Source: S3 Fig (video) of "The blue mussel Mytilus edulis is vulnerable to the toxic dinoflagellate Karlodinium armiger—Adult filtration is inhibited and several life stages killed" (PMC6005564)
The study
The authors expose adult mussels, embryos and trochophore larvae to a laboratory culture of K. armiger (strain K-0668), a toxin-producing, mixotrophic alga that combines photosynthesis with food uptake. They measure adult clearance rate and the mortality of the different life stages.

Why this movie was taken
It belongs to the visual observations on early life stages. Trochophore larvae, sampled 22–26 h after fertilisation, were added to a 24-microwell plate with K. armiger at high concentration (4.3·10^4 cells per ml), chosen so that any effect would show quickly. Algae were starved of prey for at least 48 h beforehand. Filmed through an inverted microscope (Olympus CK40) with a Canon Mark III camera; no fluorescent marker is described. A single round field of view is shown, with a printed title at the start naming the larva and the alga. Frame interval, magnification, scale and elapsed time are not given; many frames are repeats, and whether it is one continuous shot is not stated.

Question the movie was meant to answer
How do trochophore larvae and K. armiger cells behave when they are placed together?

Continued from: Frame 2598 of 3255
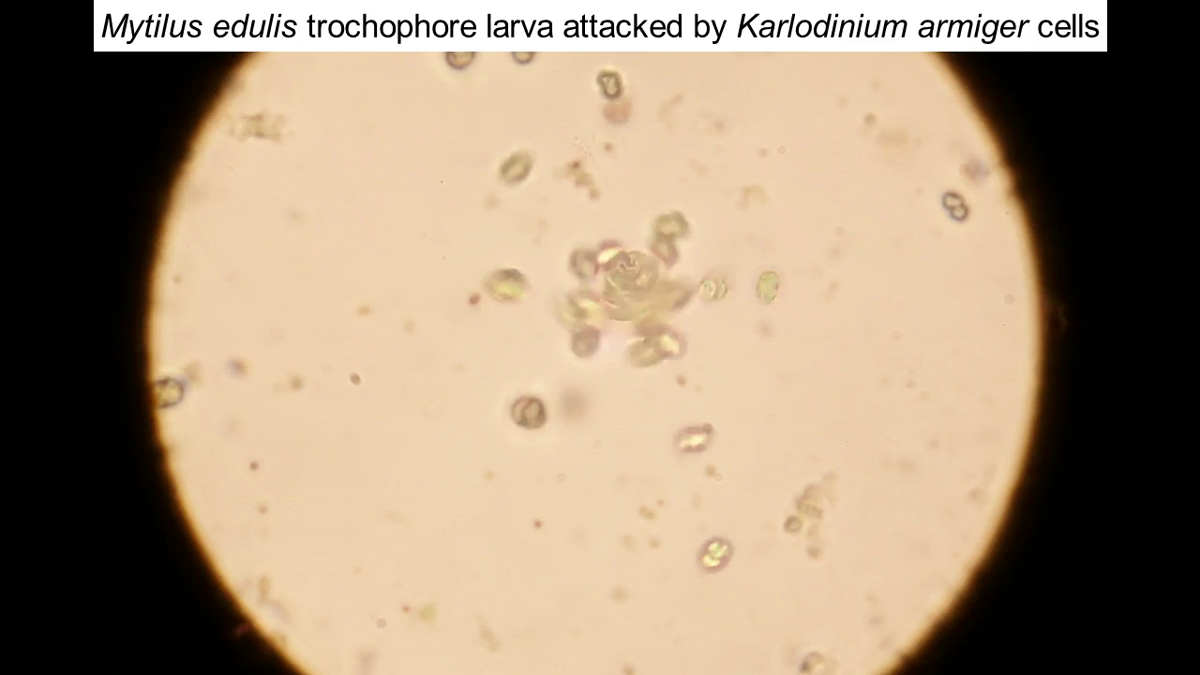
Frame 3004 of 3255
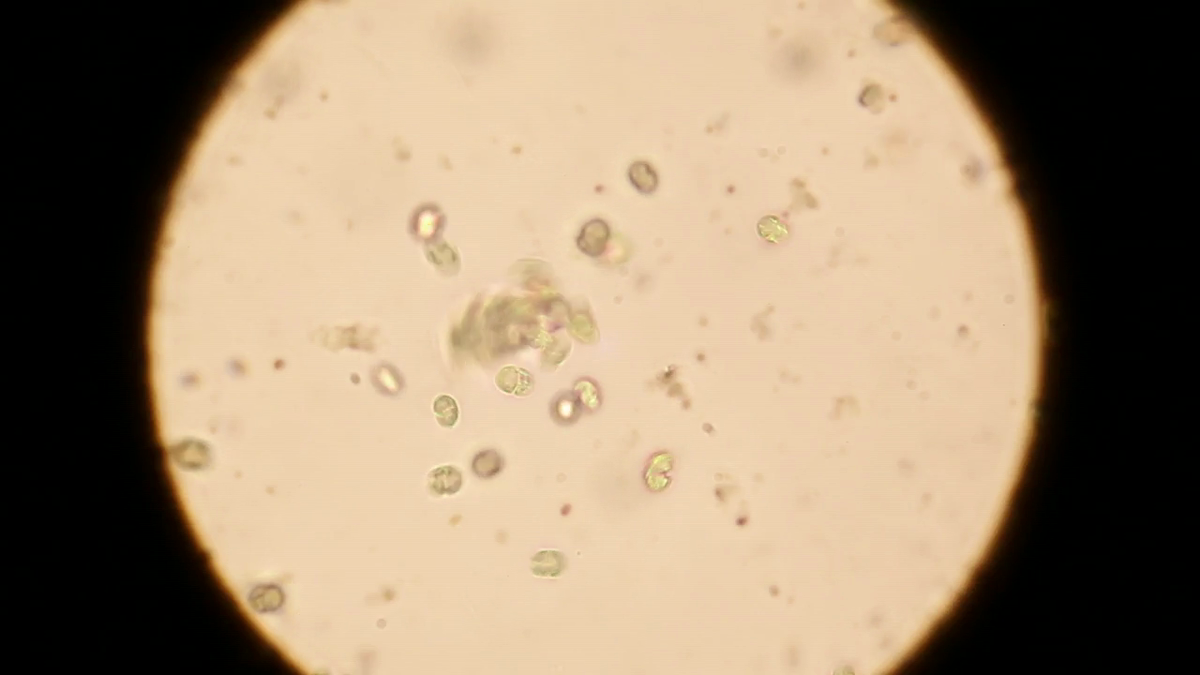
This *Mytilus* larva beats its cilia and moves, so the attack is on a living, swimming larva. Judged against debris and resting algae on the floor, it travels about three of its own widths, then doubles back and turns, and the view shifts as if to follow it. Streaked cilia fan from its edge at times, its contents smear into arcs as it spins, and by the end its body is blurred while neighbouring algae are sharp, so it is moving fast.

A loose swarm of *Karlodinium* keeps up with it. Few cells touch the larva midway, then about a dozen crowd around it, and later several spread out again. Such turnover suggests repeated brief contacts, with cilia perhaps dislodging some cells. Chemical attraction to leaking tissue probably holds the swarm, though entrainment in larval flow or fine tethers could contribute. There is no clear shrinkage, and feeding remains unproven.

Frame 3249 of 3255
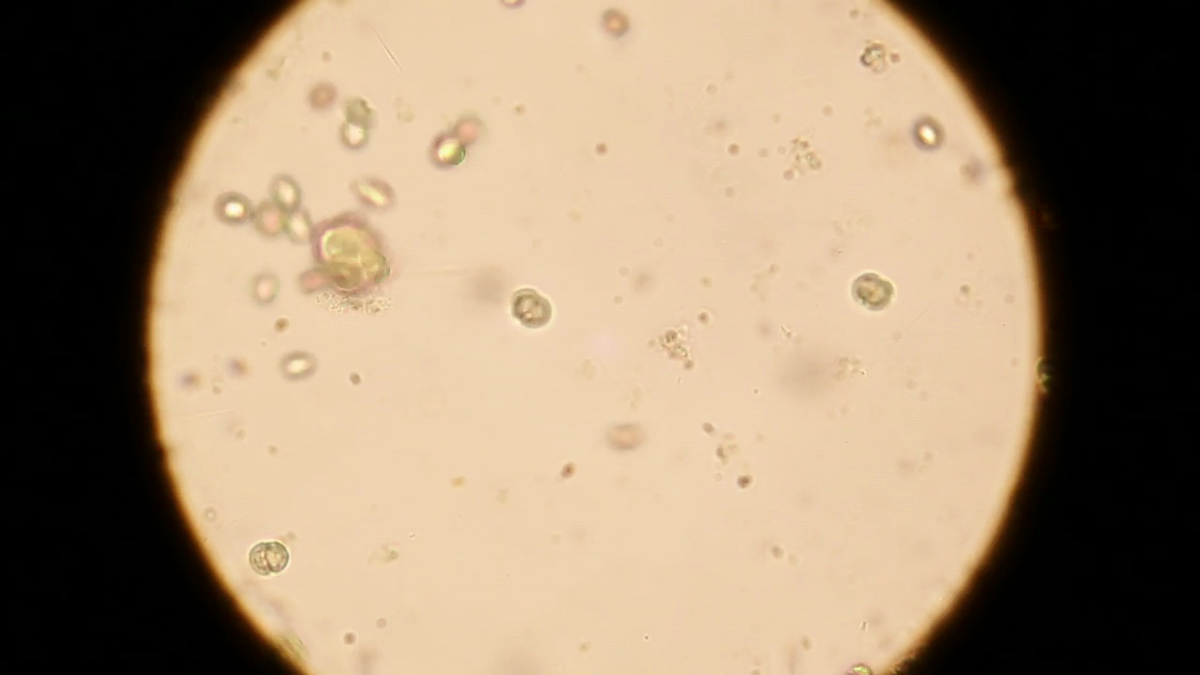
The *Mytilus* larva is still alive and driven by its cilia for most of this interval, but it mostly spins within its swarm of *Karlodinium* and makes little headway. Its granules smear into concentric arcs, so it is rotating fast. Some algae at its edge smear along the same curves, carried round by attachment, fine tethers or the vortex it creates. Meanwhile it shifts about two of its own widths past fixed floor debris, mostly toward the end. Many algae keep pace, favouring tracking or tethering over chance crowding, while a larger alga, probably resting on the floor, stays behind.

By the end the streaks are gone and the larva is a compact body, with one alga overlapping its edge and most others off to one side. Rotation has slowed or paused, perhaps from toxin or fatigue; a similar calm moment earlier was followed by renewed spinning, so lasting arrest is not shown. The body remains about two alga widths across, as when this scene opened, so pursuit is clear but feeding is not.

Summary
Two opposing systems meet here: ciliary beating by *Mytilus* larvae and attachment by prey-starved *Karlodinium*. The movie joins five scenes. The first two may show the same larva at different magnification, the others probably different larvae, so their order is not a time course; only frame numbers are available.

In frames 1–645, two algae stay attached to a small ciliated body that does not swim. Its cilia nevertheless move, apart from two abrupt arrests: one at about frame 235, followed by recovery near frame 300, and one at about frame 595, not clearly reversed before the cut. In frames 722–1303, one alga pivots on a neck joining it to a lumpy, two-lobed larva whose cilia still move; alga and neck settle together toward the larva by about a fifth of the alga's width, which does not prove feeding. In frames 1387–1940, an intact larva turns on the spot and no alga attaches. In frames 1947–2591, a larva held by debris repeatedly draws algae in and throws them back. In frames 2598–3249, a moving, fast-spinning larva is accompanied by a swarm of algae; its rotation slows or pauses near the end. Ciliary flow probably prevents attachment to intact larvae, but beating alone does not remove algae that already hold on.

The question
The movie answers partly. *Karlodinium* may pass a larva, approach and be turned away, swarm around it, or stay attached. Intact larvae keep moving or stay anchored without attached algae (frames 1387–2591); repeated in-and-out cycles of single algae are clearest between frames 2094 and 2591. Swarming around a living larva is clear in frames 2598–3249, and lasting attachment to bodies that do not swim in frames 1–1303. Ciliary rejection is likely, but strokes are unresolved and avoidance by the algae is possible. The movie does not show toxin action, transfer of larval contents, death, or one larva passing from defence to attachment.

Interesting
1. An anchored larva may pump its attackers inward and then eject them. One alga drifted in and out several times, leaving about twice as fast as it entered in its clearest cycle, and others followed the same pattern with a change of focal plane (frames 2094–2591). Ciliary flow could both raise encounters and prevent contact. Confidence is fairly high for the cycles, moderate for the cause; track inert beads and live algae around held larvae, with cilia active or arrested.

2. A larva carrying algae stops all its visible cilia at once and can restart them (frames 235–300, again from about 595). Annelid larvae make spontaneous, nerve-driven arrests (PMC5531833); here the arrest could be the same, a response to attack, or toxin. Confidence in the arrests is high, in their cause low. Compare arrest frequency in larvae with no algae, dead algae, culture filtrate and live algae.

3. The swarm keeps pace with a spinning larva, and some algae smear along its rotation (frames 2598–3249). This could mean chemical tracking, fine tethers or trapping in its vortex. Co-movement is fairly certain, its cause is not. High-speed imaging, dead algae as passive controls and leachate from damaged larvae would separate these.

